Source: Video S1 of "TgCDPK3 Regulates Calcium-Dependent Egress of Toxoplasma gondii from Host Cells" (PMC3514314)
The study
The authors disrupt the gene for TgCDPK3, a plant-like calcium-dependent protein kinase, in Toxoplasma tachyzoites, and compare knockout and wild-type (parental ΔKu80) parasites in growth, invasion, motility and exit from host cells.

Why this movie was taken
It belongs to a pair, one of wild-type and one of knockout (ΔTgCDPK3) parasites, filmed live under the same stimulus. The caption attached to this file says wild-type, but the strain is unsure: the file may be the knockout movie. Parasites were grown for about 30 h in human foreskin fibroblasts, where they lie inside vacuoles. The calcium ionophore A23187 (8 µM) was added at about 25 to 30 s. Single greyscale transmitted-light view, no fluorescent marker. The printed clock runs from 00:00 to 10:00, read as min:s; 301 frames make this about 2 s per frame, although the methods say 3 s. No scale is given.

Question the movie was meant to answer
What do the intracellular parasites do after the ionophore is added, and if anything changes, when?

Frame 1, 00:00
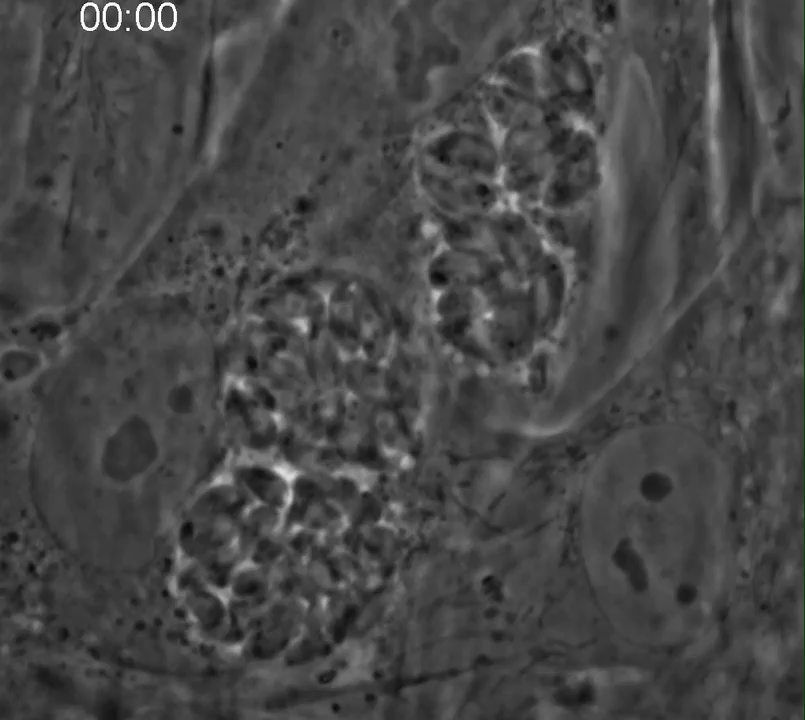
Toxoplasma tachyzoites are growing here inside human fibroblasts, each clone enclosed in a parasitophorous vacuole that shelters it from the host cytoplasm. Four or so crowded vacuoles lie close together beside a large host nucleus with dark nucleoli. Their packed, crescent-to-oval parasites, separated by phase-bright gaps, fit the several rounds of division expected by 30 h, though overlap prevents a reliable count.

From other work, tachyzoites leave when their cytosolic calcium rises. Calcium-dependent kinases then promote microneme secretion, which releases a perforin-like protein that helps breach the vacuole membrane, and activate the actin-myosin motor that drives gliding out of the host. A23187 imposes the calcium rise directly, so the experiment asks whether parasites can turn that signal into exit, a step in which TgCDPK3 is suspected to act. Prompt exit would fit wild type and a long delay the knockout, but the strain is uncertain, so behaviour must be read without assuming either.

Ionophore has not yet been added. The parasites are still grouped within smoothly rounded vacuole outlines, none is clearly free outside, and the neighbouring host nuclei look intact. This is the intracellular, pre-stimulus state; a single frame cannot show whether any parasite is moving.

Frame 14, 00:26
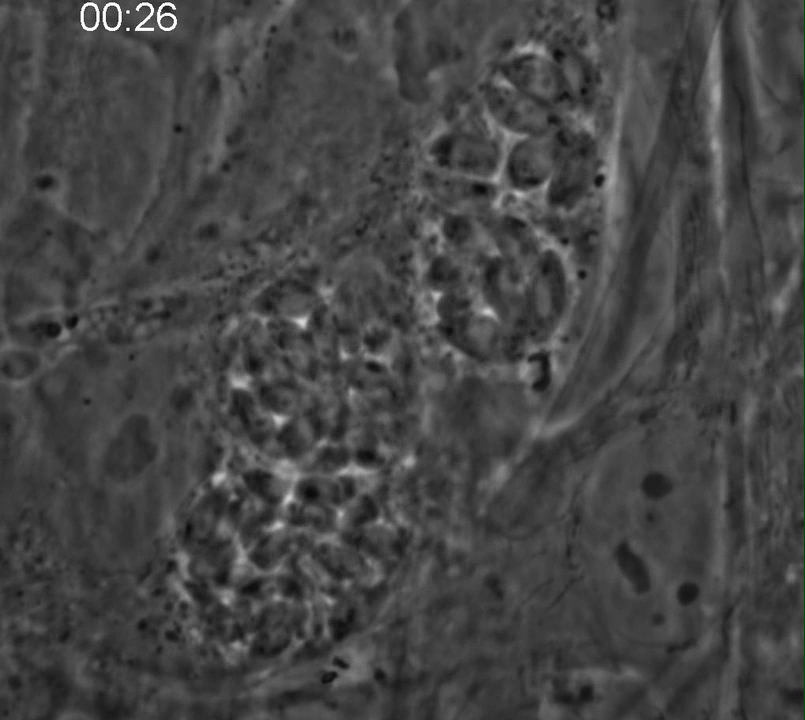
The parasites stay resident through this baseline: every vacuole keeps its rounded outline and its place beside the host nuclei, and no tachyzoite crosses a vacuole border or appears outside. The individual parasites seem to change shape and new ones come into view, but host nucleoli fade and fibres sharpen gradually over the same seconds, so the focal plane is drifting through the stacked parasites rather than the parasites rearranging.

This is what a resting, replicating clone should look like. Intracellular tachyzoites are known to hold cytosolic calcium low, leaving microneme secretion and the gliding motor largely idle, and the lack of any visible gliding here is consistent with that. The ionophore is only now being added, so this stillness does not yet separate wild type from knockout. It does give the reference: vacuole breakdown or parasite dispersal after this point would be a change from a stable state.

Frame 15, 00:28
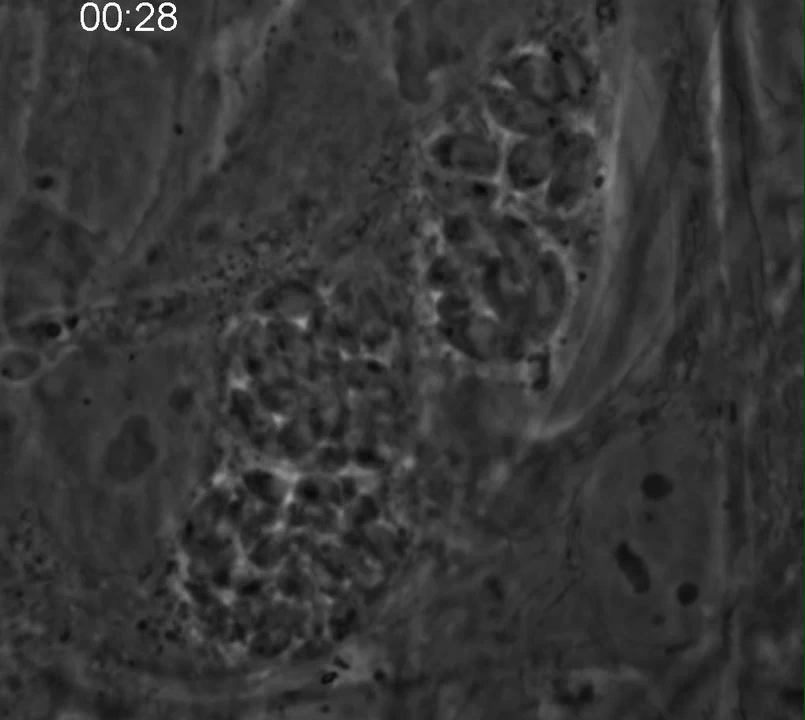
The parasites have not visibly responded: over these two seconds each clone keeps its rounded vacuole outline, its tachyzoites hold the same packing, and none has crossed into the host cytoplasm or left the cell. The whole field dims together, host nuclei and empty fibroblast areas included, so this is a change in lighting, not a loss of parasite or vacuole contrast. It falls within the stated addition window and probably comes from the medium or light path being disturbed as A23187 goes in, which would make about 00:28 a reasonable time zero for the stimulus.

No reaction this early says little about TgCDPK3 or strain. The ionophore still has to mix through the medium and reach the parasite membranes inside the host cell before it can raise their calcium, and microneme secretion and motor activation come after that. The delay from here to first movement or vacuole breakdown is the informative measure.

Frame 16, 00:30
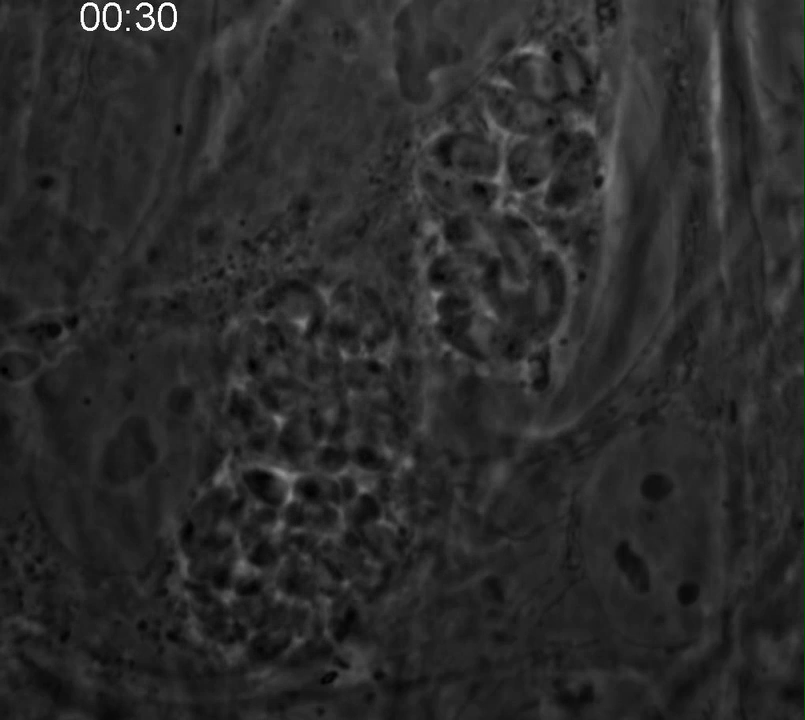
The parasites still show no response to the ionophore. Each clone stays inside its rounded vacuole border, and the large tachyzoites in the vacuoles beside the host fibre bundle keep the same neighbours, with none gliding or emerging. Some parasites look more sharply outlined and a few crescent shapes seem altered, but fine edges and granules of the uninfected host cytoplasm shift in sharpness at the same moment, so a small focus change, probably from adding the drug, explains this better than parasite movement.

The field dims further instead of recovering, so the lighting change was not a single-frame flicker and the addition may still be under way. With the drug at most a few seconds in the dish, parasite calcium may already be starting to rise, but nothing in unlabelled light would report that. The intact borders show only that no large-scale vacuole breakdown or exit has begun, which either strain could show this early.

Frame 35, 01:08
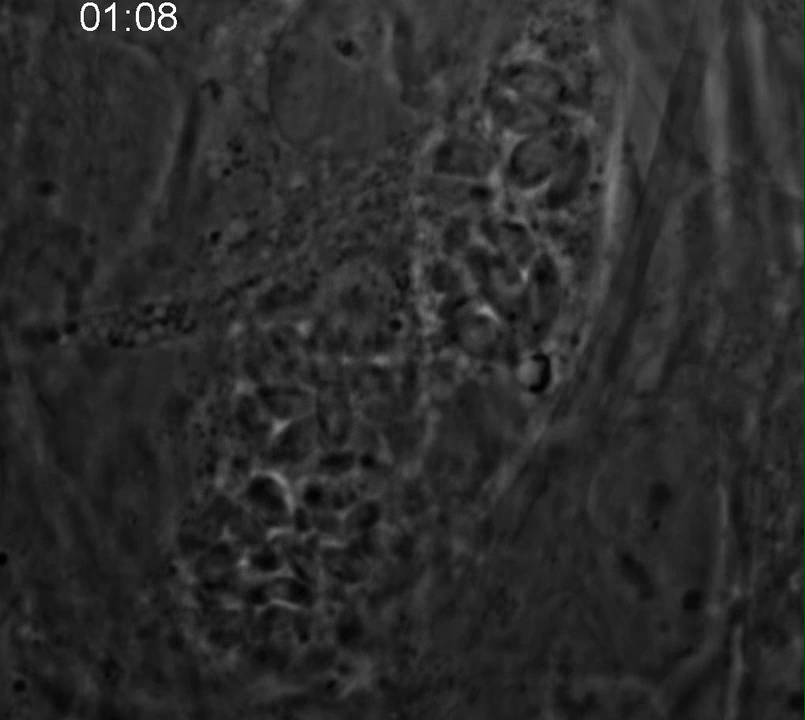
The parasites beside the host fibre bundle are probably beginning to respond, although none has left about 40 s after the probable ionophore addition. From about 00:50 the hooked parasite in the middle of the large round vacuole opens out and a bright corner forms beside it, while the pale core of the parasite along its edge narrows. The host nuclei and fibres change much less over the same seconds, so focus alone explains this poorly. The middle and lowest clones alter less, and no parasite glides into the host cytoplasm.

After 01:02 parasite outlines and vacuole borders soften in all the clones as a previously hidden host nucleus and granular cytoplasm sharpen and nucleoli elsewhere blur. A focus shift explains most of this, though it could hide early weakening of a vacuole membrane.

The first small shape changes would fit parasites sensing the calcium rise before they have enough secretion or motor force to breach the vacuole. From other work, more than 95% of wild-type vacuoles are lysed within two minutes of A23187 (PMC3510250), so the absence of exit at 40 s does not yet point to loss of TgCDPK3.

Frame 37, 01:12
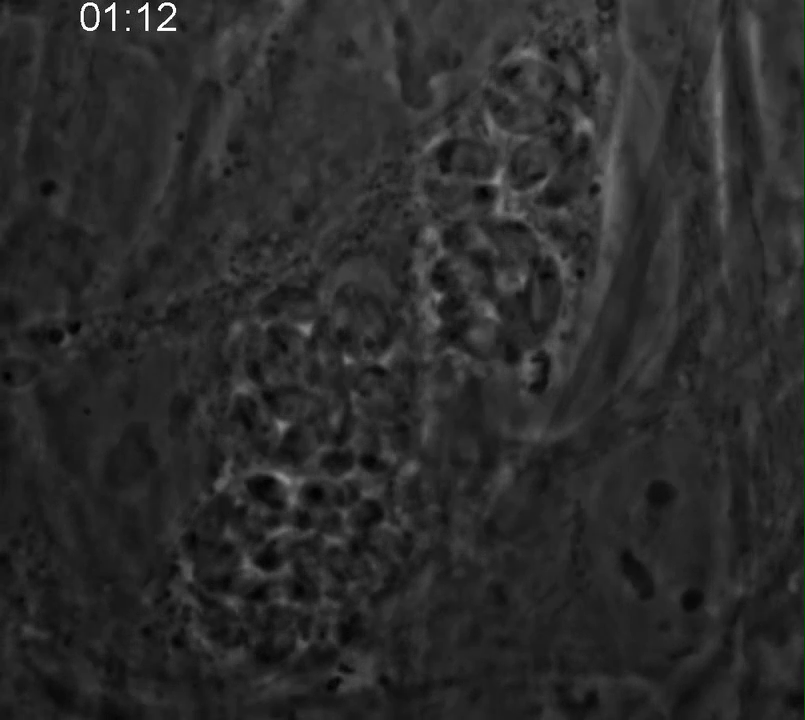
The tachyzoites are still inside their vacuoles about 44 s after the probable ionophore addition, and nothing here shows that exit has begun. Different parasites come into view in each clone: a long crescent in the vacuole beside the host fibre bundle is clear at 01:10 but gone from view at 01:12, when rounder profiles and a smooth vacuole edge take its place. Over the same two seconds the outline of one host nucleus vanishes while another's nucleoli sharpen, so the focal plane has jumped to a different layer of stacked parasites. Real twisting within a vacuole could be hidden by this jump.

The softened borders that I said might be early membrane weakening look rounded and continuous again, which argues against vacuole breakdown. The clones also remain compact, with no parasite in the surrounding host cytoplasm. The parasites have therefore probably not yet combined enough membrane disruption and motor force to leave, a delay still compatible with either strain.

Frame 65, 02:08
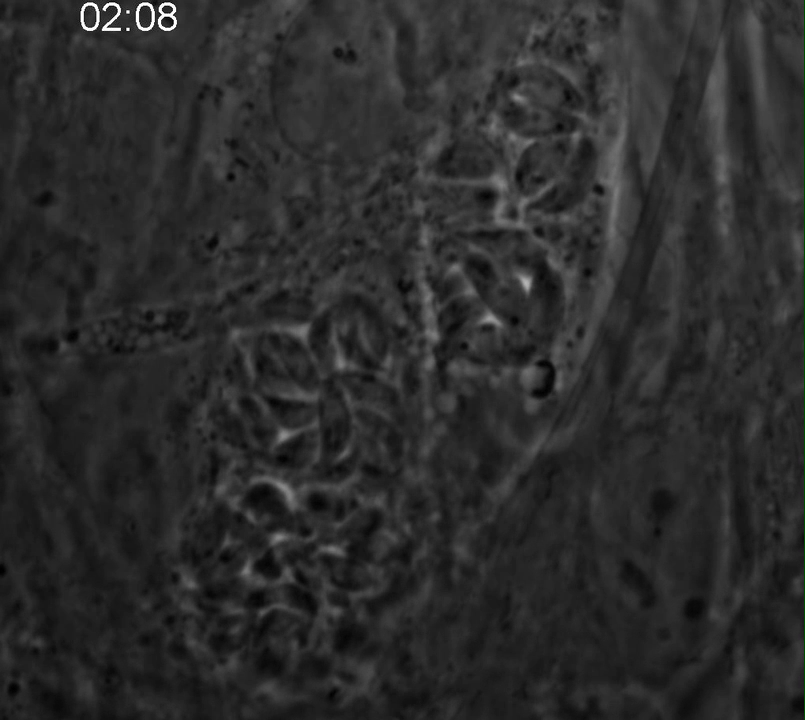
The parasites have responded inside their vacuoles without leaving, about 100 s after the probable ionophore addition. Between about 01:16 and 01:54 vague rounded profiles turn into broad, sharply outlined tachyzoites pressed together along thin bright lines, first in the vacuoles beside the fibre bundle and then most strongly in the middle clone, where an upright parasite widens and an arched pair takes shape. Host nuclei and fibres keep almost the same appearance meanwhile, and the parasites change about three times as much as they do, twice the ratio in an abrupt focus jump. Parasite shape change, twisting or tighter packing is therefore the likelier cause; a vacuole tilting in depth remains possible. By 02:08 the change has largely subsided, and no border has opened.

The timing is telling: in the paired movie, under the same stimulus, parasites start moving at about 01:26 and are scattered by 01:40. Here they seem to sense the calcium signal on that schedule but stop short of exit. From other work, TgCDPK3 mutants given ionophore extrude the conoid, the apical cone, with normal timing yet leave late (PMC4063958). That fits, although conoids cannot be identified here.

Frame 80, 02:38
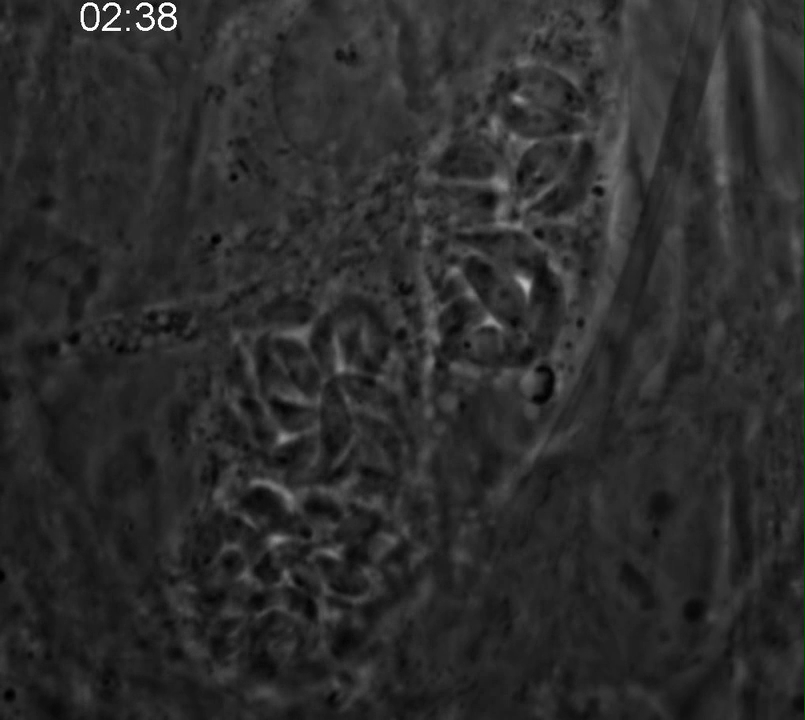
The tachyzoites remain inside their vacuoles about 130 s after the probable ionophore addition, with no clear sign of gliding or exit. In the middle clone, one long crescent-shaped parasite can be followed throughout, lying against the same siblings. The bright gaps between parasites there and in the vacuole beside the fibre bundle also stay put. Smaller rounded profiles appear gradually in the lowest clone, but a host nuclear outline and cytoplasmic granules change sharpness too, so slow focus drift through stacked parasites is the likelier cause.

A23187 should raise calcium in the host as well as the parasites, yet the fibroblasts stay spread, with no obvious rounding or collapse. The host is therefore not visibly breaking open around the clones, and leaving would still depend on the parasites' own secretion and motility. This longer wait adds some weight to a delayed response, as expected without TgCDPK3, but slow wild-type exit remains possible.

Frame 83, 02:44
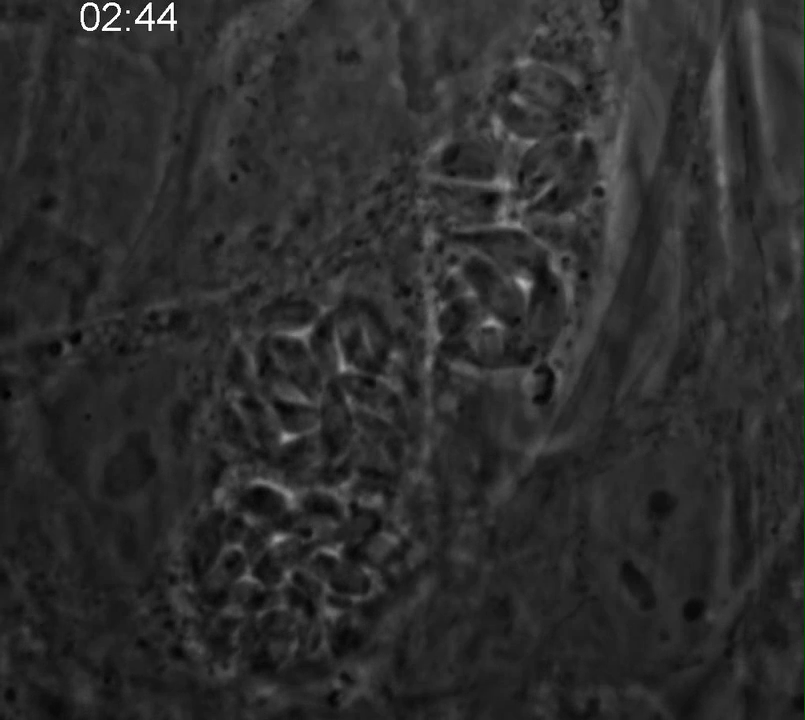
The tachyzoites are now still inside their vacuoles about 136 s after the probable ionophore addition. The focal plane switches between two layers here and returns, and at 02:44 the parasites almost exactly repeat their 02:40 outlines: the arched pair in the middle clone, the crescent below it and the bright gaps in the vacuole beside the fibre bundle are all back in the same places. The shape changes of the second minute were therefore a burst that has died down in the parasites that can be followed, not continuing activity.

Tachyzoites moving in a three-dimensional gel average about 0.6 µm per second with peaks near 2 µm per second (PMC3906025), so an active parasite could have moved from a third of a body length to about a whole one in those four seconds. The motor is therefore probably not driving sustained movement, though brief twisting or microneme secretion without movement could go unseen. Vacuole borders remain continuous. A response that starts but is not carried through to exit is what loss of TgCDPK3 would predict, though this does not establish the strain.

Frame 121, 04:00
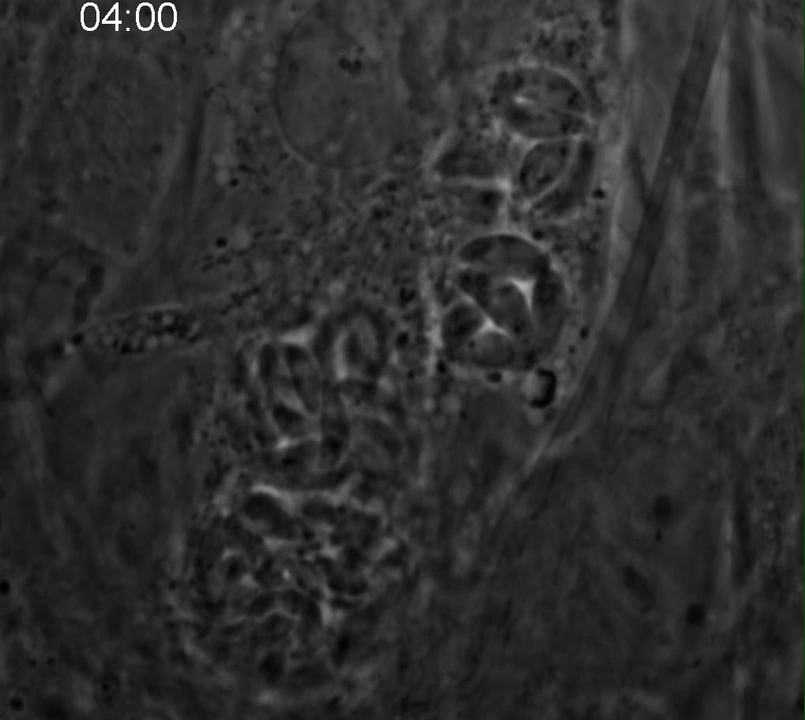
One tachyzoite in the middle clone twitches at about 03:42, some 194 s after the probable ionophore addition, but none has left or reached the host cytoplasm. The upright crescent parasite changes within 2 s: the bright line along its shoulder, which it shared with a neighbour, disappears and it settles into a straighter outline. The host nucleus beside the clones does not change at that moment, so this is a real, brief movement and not focus. The parasites can evidently still generate some force.

Otherwise the clones are quiet. In the vacuole beside the fibre bundle, the bright gaps where parasites meet hold their places for the whole 76 s. The lowest clone gradually loses its neat rounded profiles for an irregular pattern as a host nuclear outline emerges and other nucleoli blur, so slow focus drift probably explains most of it, though twisting there cannot be excluded.

Smooth vacuole borders show no gross rupture, though a perforated membrane could look intact. An isolated twitch without sustained gliding fits a weak calcium-to-motor response, as expected without TgCDPK3, better than prompt wild-type exit, but a slow wild-type response would look similar.

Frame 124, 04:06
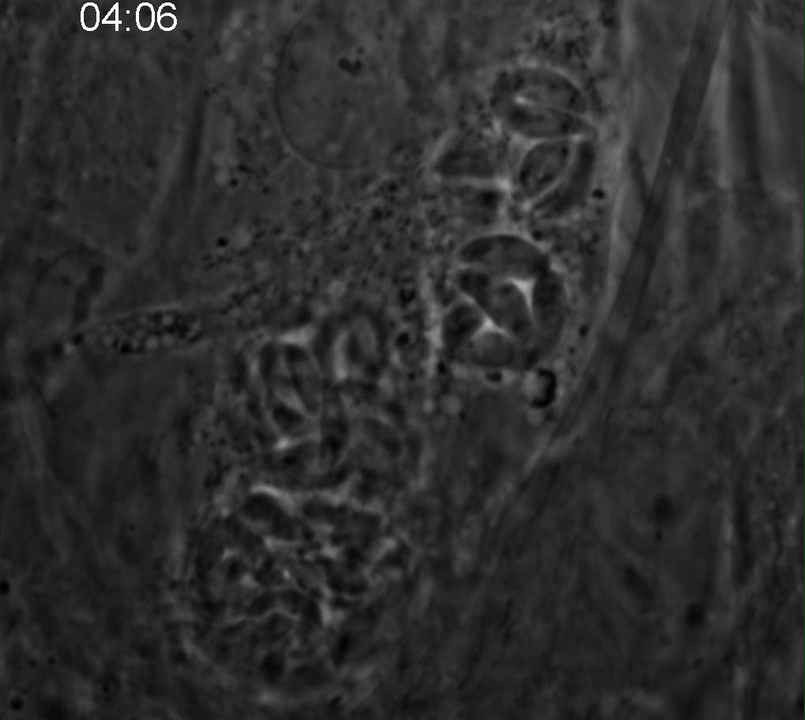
The tachyzoites remain still inside their vacuoles about 218 s after the probable ionophore addition. The focal plane barely shifts over these six seconds, with the host nuclear outline and nucleoli holding steady, so this is a cleaner test of movement than most earlier intervals. In the vacuole beside the fibre bundle, each parasite and bright gap keeps its place, as does the arched pair in the middle clone. The lowest clone also holds its irregular pattern, which weakens the possibility I left open of ongoing twisting there.

Small granules in the surrounding host cytoplasm do shift slightly, probably through ordinary organelle jostling or transport, so the stillness is specific to the parasites and not a frozen field. Their gliding motor is therefore probably still not producing sustained movement. Unlabelled light cannot show whether calcium has risen or micronemes have been secreted, and six more quiet seconds add little to the strain question.

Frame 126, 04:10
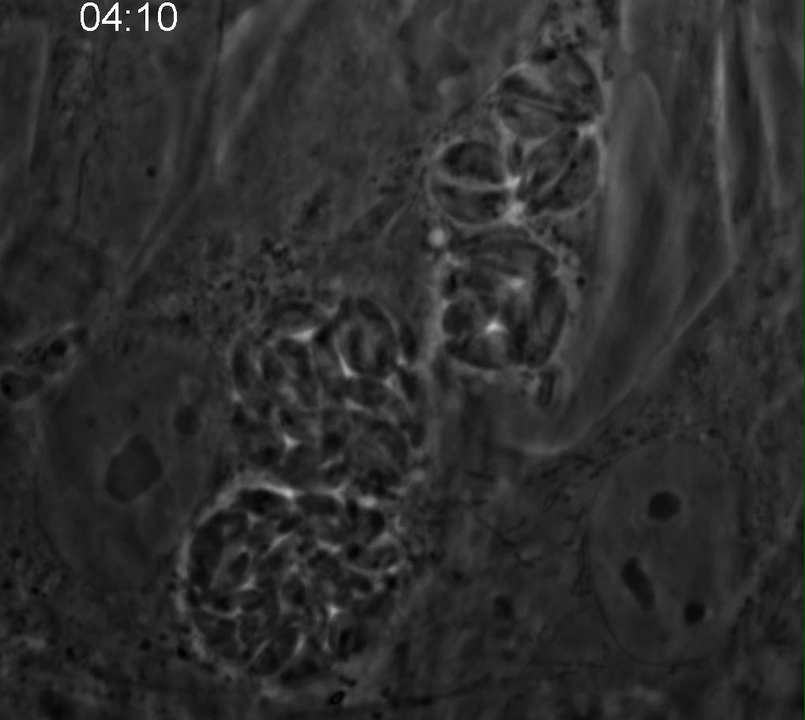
The tachyzoites are still inside their vacuoles about 222 s after the probable ionophore addition. They hold still to 04:08, and the abrupt new pattern at 04:10 comes from a focus jump: two host nuclei with sharp nucleoli appear as another nuclear outline vanishes. The jump could hide small twists.

This layer resembles the one before the drug, because the same nucleoli and the edge of the fibre bundle are sharp again, and it shows that the parasites did not return to their starting state. The host nuclei look much as they did at 00:00, but the lowest and middle clones are packed differently: the lowest now has a smooth bright rim tightly filled with clearly outlined parasites. The vacuole contents therefore probably rearranged for good after the ionophore, even though nothing broke out; a small change in depth relative to the host could contribute.

Nearest the fibre bundle, the parasites appear divided among several small rounded compartments, so my early count of four or so vacuoles was probably too low. If these are separate vacuoles, their shared response without exit points to a block affecting every clone, though not to its cause or the strain.

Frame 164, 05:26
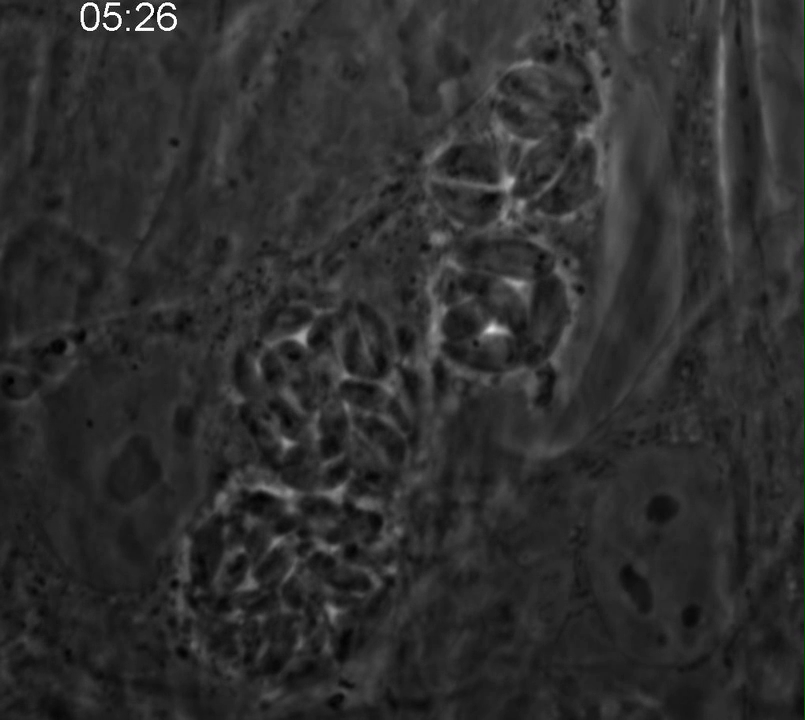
The tachyzoites remain in their vacuoles about five minutes after the probable ionophore addition, with no sustained gliding or exit. In the middle clone, a rounded profile gradually resolves into two elongated parasites separated by a bright line. Their bright junctions with neighbours stay in place while a host nucleus blurs, so slow focus drift is the likely cause. Division is an unlikely explanation, because daughter formation in *Toxoplasma* is known to take far longer than a minute.

The lowest clone's rim becomes grainier and less continuous, but its parasites keep their packing and none spills out. This too is probably focus, although a small leak through the vacuole membrane would be hard to see.

All the clones have thus been quiet since their response in the second minute, which argues that the response stopped short and is not building slowly toward exit. Weak coupling from calcium to secretion and motility, as expected without TgCDPK3, would fit. Poor drug delivery fits less well, because parasites changed on the same schedule as those in the paired movie, though nothing here measures calcium.

